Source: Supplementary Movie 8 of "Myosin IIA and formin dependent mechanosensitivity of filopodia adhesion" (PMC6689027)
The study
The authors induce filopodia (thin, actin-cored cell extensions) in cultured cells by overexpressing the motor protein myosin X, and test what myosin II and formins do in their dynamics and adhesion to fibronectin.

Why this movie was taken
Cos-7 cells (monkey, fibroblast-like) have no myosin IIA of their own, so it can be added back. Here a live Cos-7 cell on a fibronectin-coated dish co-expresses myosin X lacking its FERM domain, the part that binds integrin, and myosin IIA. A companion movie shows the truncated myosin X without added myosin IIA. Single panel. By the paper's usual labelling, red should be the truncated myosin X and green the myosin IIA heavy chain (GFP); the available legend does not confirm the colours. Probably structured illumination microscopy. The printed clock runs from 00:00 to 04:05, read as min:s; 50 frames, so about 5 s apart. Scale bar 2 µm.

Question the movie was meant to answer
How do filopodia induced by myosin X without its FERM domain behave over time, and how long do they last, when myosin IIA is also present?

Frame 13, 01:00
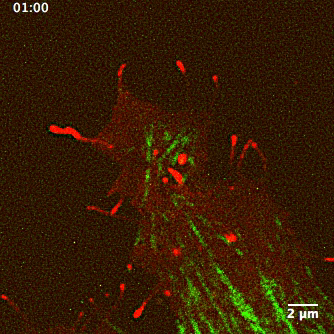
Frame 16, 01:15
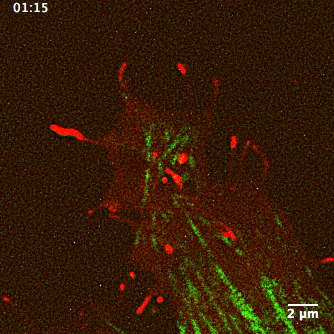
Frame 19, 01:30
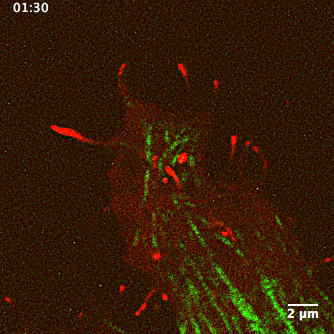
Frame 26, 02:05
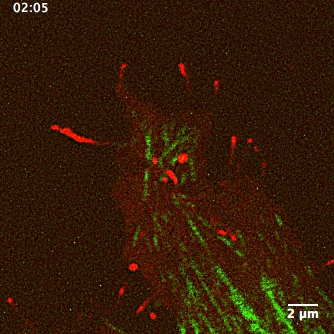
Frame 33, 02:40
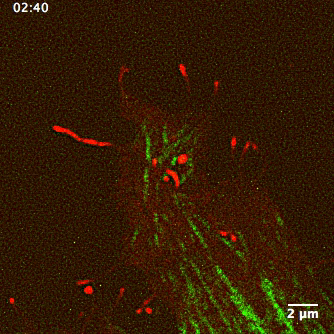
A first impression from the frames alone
A round motor-rich body leaves the cell outline, moves in bursts without a visible shaft, then doubles back. Seen: a compact spot of truncated myosin X comes into view by about 00:55, creeps toward the margin, crosses it at about 02:00-02:10 and travels roughly 8-9 µm by 03:35. It moves in slow-fast-slow steps, passes another filopodium, then turns back. It stays round and bright while a neighbouring rod shows a shaft. Known: myosin X collects at filopodial tips, and dorsal filopodia can lie above the focal plane. Inference: it may be the tip of a long dorsal filopodium leaning down, a shed tip fragment or vesicle, or a body still tethered by a very thin strand. Shedding of motor-rich tips would be an unusual end for a poorly anchored filopodium.

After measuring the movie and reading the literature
A round motor-rich spot drifts off the cell
In one movie, one bright round spot of truncated myosin X, about 0.6 µm wide, drifts in bursts from over the cell onto the open dish, turns and slows beside another filopodium tip; it is most simply the tip of a raised filopodium whose shaft is not seen, but a pinched-off tip cannot be excluded.

What cannot be tested comes first: with no z-stack, actin or membrane marker, this movie cannot show whether the spot is connected to the cell or what moves it. The claim covers one body in one movie.

The spot is real. It is compact, rich in truncated myosin X, about 0.6 µm across, and followed without a break from frame 12 to 50. It is the farthest traveller of 24 long tracks. It moves slowly over the cell, crosses the margin near frame 26, lies 9.2 µm from its start at frame 44, then turns. Slow stretches are broken by steps of 147 and 259 nm/s. Drift is negligible, and a second round spot does not share its steps.

Two details refine the first reading. Before frame 12 dimmer spots sit where it appears, so it may have come into focus or gathered from them. And the 'doubling back' is an approach to a static tip: the distance falls from 1.53 to 0.55 µm and the body nearly stops. Binding is untested.

No shaft was found. A line search that finds the neighbouring rod's shaft at 16 grey levels gives at most 2.7 for the body at frames 36-44, pointing to the static tip, against about 1 on empty dish. Other windows were inconclusive. This excludes only a straight, in-plane shaft as bright as the rod's; the paper's figures show tips whose shafts are unseen in this channel.

The motion is persistent and about a hundred times too slow for free diffusion (Stokes-Einstein estimate), so loose debris is unlikely. Typical speeds fit filopodia; the fastest step does not.

A similar body occurs in 1 of 4 other movies: Movie 4, with full-length myosin X and a motor-impaired myosin IIA, over at least 5 µm. It stays inside the outline, so it may be something else, and 0 of 4 movies repeat the exit. If the two are the same, loss of FERM is not required.

I favour a raised filopodium tip with an unseen shaft (65%), over a detached but adherent or dragged tip (20%) and a thin membrane tether (10%). Against my choice: no shaft, a long swing, a round large body, steady focus. The paper mentions upper-surface filopodia but does not describe this body in what I read. Sweeping free tips and shed tip vesicles are known. What is left is one event, a modest lead.

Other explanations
1) Detached tip or filopodium-derived vesicle that stays adherent, is dragged, or is handed to a neighbouring filopodium: about 20%. For: no shaft found, round, no systematic brightness loss, leaves the margin beside an emerging rod filopodium (f28-33), ends beside another tip. Against: no scission seen in 1 of 1 event; directed motion of an orphan body needs a puller; brightness is saturated, so its constancy is weak evidence.
2) Still joined by a thin actin-free membrane tether: about 10%. For: hardly visible tethers are described here for bead-pulled tips. Against: no pulling bead here; no straight tether signal found; a curved one was not tested.
3) Freely floating debris: under 3%; about 100 times too slow for free diffusion and persistent.
4) Vesicle inside the cell: under 2% once outside the outline; possible for the Movie 4 body, which never leaves it, so that body may be a different thing.
5) Drift, splice or processing artefact: under 1%. The dark ring is the expected SIM halo around a bright object.
6) Circular pivot: f24-44 fits an arc of radius 5.7 µm, residual 0.20 µm, but the fit centre is below the image, no shaft points to it, and any gently curved path fits such an arc; not discriminating.

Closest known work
Nearest opened: PMC8960877 (passages). Free filopodia tips sweep and rotate in 3D, mean 0.4 deg/s, slower when myosin X is depleted. Same kind of tip motion; what is left here is a single shaftless round body crossing the margin and ending beside another tip.
PMC6689027 (source; passages, Figs. 1-2): upper-surface unattached filopodia and tethers; no travelling round body described.
PMC11527427 (opened, passages): Myo10 puncta elongate at median 160 nm/s, Myo10 increases dorsal filopodia; no round body leaving a cell in the passages read.
PMC10585809 (opened, passages): macrophage filopodial tip vesicles, 0.5-1.5 µm, shed from tips; similar size, different cell, no myosin X in the passages read.
PMC8448080 (opened, passages): review citing filopodia scission into vesicles with I-BAR proteins (Nishimura 2021, not opened).
PMC8456781 (search listing only): Myo10 FERM deletion and integrin activation at tips.

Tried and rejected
Circle fit as a test of pivoting: not discriminating. Angular search around the body gives strong peaks in many frames (z up to 21.7); by eye these are the crossing rod and static tips, so it cannot show or exclude a tether. First tracker lost the body at f31 at the 1.3 µm step; replaced. First cross-movie linker returned no output; rewritten. Separate Movie 4 track lost the body at f27-30. Movie 2 shows red only, and the three-colour Movie 6 was not opened, so whether shaftless tips carry actin was checked only in Figs. 1-2. Curved shafts and the fraction of ordinary tips lacking a visible shaft were not measured.

